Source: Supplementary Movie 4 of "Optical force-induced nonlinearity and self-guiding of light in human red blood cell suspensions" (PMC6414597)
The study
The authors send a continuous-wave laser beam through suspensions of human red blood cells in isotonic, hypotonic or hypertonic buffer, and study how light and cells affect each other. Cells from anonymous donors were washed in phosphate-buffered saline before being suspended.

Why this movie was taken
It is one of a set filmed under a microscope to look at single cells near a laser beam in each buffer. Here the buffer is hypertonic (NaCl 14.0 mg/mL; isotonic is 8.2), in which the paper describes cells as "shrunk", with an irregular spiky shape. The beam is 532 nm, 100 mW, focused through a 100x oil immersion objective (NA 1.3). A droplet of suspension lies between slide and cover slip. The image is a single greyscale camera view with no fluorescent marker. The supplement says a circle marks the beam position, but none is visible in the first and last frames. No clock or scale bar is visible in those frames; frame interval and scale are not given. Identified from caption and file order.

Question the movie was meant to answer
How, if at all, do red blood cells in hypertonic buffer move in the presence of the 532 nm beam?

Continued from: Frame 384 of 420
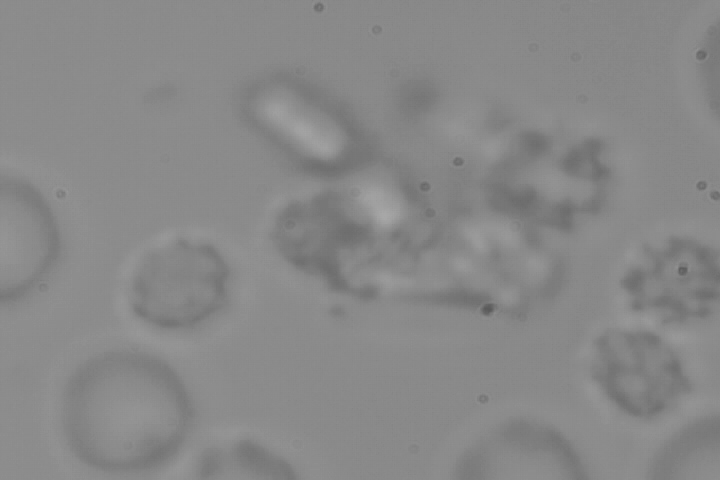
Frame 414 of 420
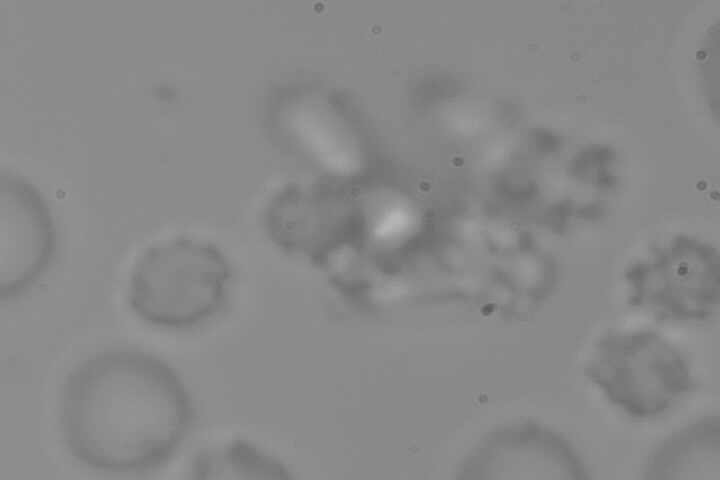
A cell is probably now held near the trap at the centre of the group. The diffuse slanted band beside the outer crenated cell condenses into a compact bright spot by about frame 399, inside a round pale zone with a dark border, then stays almost in place. The spot is much shorter than a cell diameter and slants across the earlier band, so it more likely reflects haemoglobin focusing lamp light in a tilted, folded or stacked cell than one flat edge-on disc; leaked laser light is not excluded.

The outer crenated cell, still edge-on, slides inward again and swings its axis toward this spot while dimming and blurring. It was therefore not only pushed in depth, as I suggested at frame 384. The crenated cell below shifts slightly outward, perhaps displaced by crowding, and shows a ring-like knob.

The opposite crenated cell also edges outward, so its earlier inward step is weak evidence for attraction. Distant cells and the rod barely travel, keeping the main action local.

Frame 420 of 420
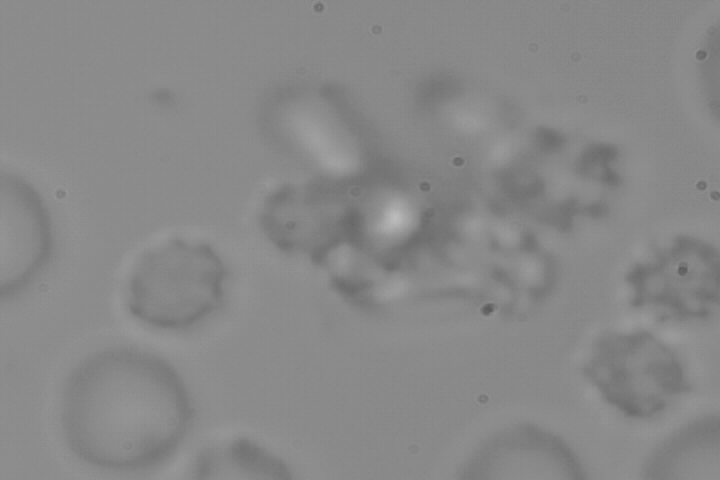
The cell held at the group's centre is probably still rotating or changing depth in the trap, without being carried away. Its slanted bright streak shortens gradually into a rounder spot by about frame 418, while its pale surround and dark border stay almost in place. Haemoglobin acting as a lens would do this as the cell's tilt or height changes; folding or overlap remains possible, and leaked laser light is still not excluded.

The edge-on outer crenated cell softens slightly and stops advancing, the crenated cell below barely moves, and the opposite one edges outward by a small amount. Inward pull is therefore not continuous; crowding probably limits how many cells fit near the focus, although shifts this small could be Brownian.

Over the whole movie, cells in this salt, knobby or smooth, repeatedly move inward, turn edge-on at nearly the same place, and then blur as they shift in depth or pass deeper into the group, while distant cells mainly drift. Optical trapping with axial pushing explains this best, but the relative share of heat-driven flow stays unresolved.

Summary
Red blood cells cannot propel themselves. Hypertonic salt draws out water, concentrating haemoglobin and raising refractive index, which should strengthen optical forces. Many cells here are crenated, though several stay smooth. Over frames 1-55, a crenated cell in the loose group turned edge-on while neighbours approached from several sides. Its flank neighbour followed, moving inward and reordering abruptly by frame 133. A large smooth cell tilted from about frame 143, showed a biconcave profile by frame 177, then blurred into a bright band by frame 206, probably by moving in depth. The spiky cell beside it turned edge-on by frame 253. Its bright body then moved more than a cell diameter into the group and slowed to a near stop by about frame 391, where it probably makes the final bright spot by lensing lamp light. The outer crenated cell travelled inward, turned edge-on between frames 346 and 362, then softened into a bright band. Overlap hid other cells' identities. Distant cells mainly drifted. Optical gradient force and torque explain this best, with probable axial pushing; heat-driven flow may contribute.

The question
In hypertonic buffer, cells near one region move inward, turn edge-on, often appear to change depth, and accumulate as a crowded, reshuffling cluster. Both crenated and smooth cells do this. The clearest evidence is frames 1-55 (first turn and convergence), 143-177 (smooth cell turning), 213-253 (spiky cell turning) and 338-362 (outer cell drawn in and turned). These four cells turn within about a third of a cell diameter of one another, as expected for a fixed beam, and ray-optics models predict that torque (PMC9867239). Pull is neither continuous nor uniform: the isolated crenated cell opposite barely travels, and some neighbours slip outward. A cell in the companion isotonic film also turns edge-on and becomes a bright band, so turning is not peculiar to hypertonic cells. The movie answers the question partly. The motion is clear, but no beam marker, beam-off period, clock or scale is visible, so trapping, flow and drift cannot be fully separated, nor speeds measured.

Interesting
1. Cells in the same salt differ in shape: the smooth cell turning at frame 177 shows no coarse spicules, whereas the outer cell stays knobby at frame 362. Smooth cells are about as wide as cells in the isotonic film, so they may have thinned or responded less. Cell age, membrane composition or glass contact could cause this. The difference is fairly certain, its cause unknown. Test density-separated cells on albumin-coated and bare glass.

2. The small cell below the outer crenated cell looks smooth-rimmed at frame 1 but finely bumpy at frames 338 and 420. It may be crenating slowly, through glass contact, continuing salt response or heating. Confidence is low, since height or tilt could reveal existing bumps; one cell of the opposite pair lost and regained visible spikes. Compare beam-on and beam-off cells using focal stacks.

3. The trap region takes in several cells, yet those that have turned pass deeper into the group and stack rather than settle where they turned. Scattering force may push them past the focus, trapped cells might refract light onto neighbours, or cells may simply collide. Stacking is moderately certain, optical coupling speculative. Image in three dimensions while varying cell number and power, and use tracer beads to measure flow.

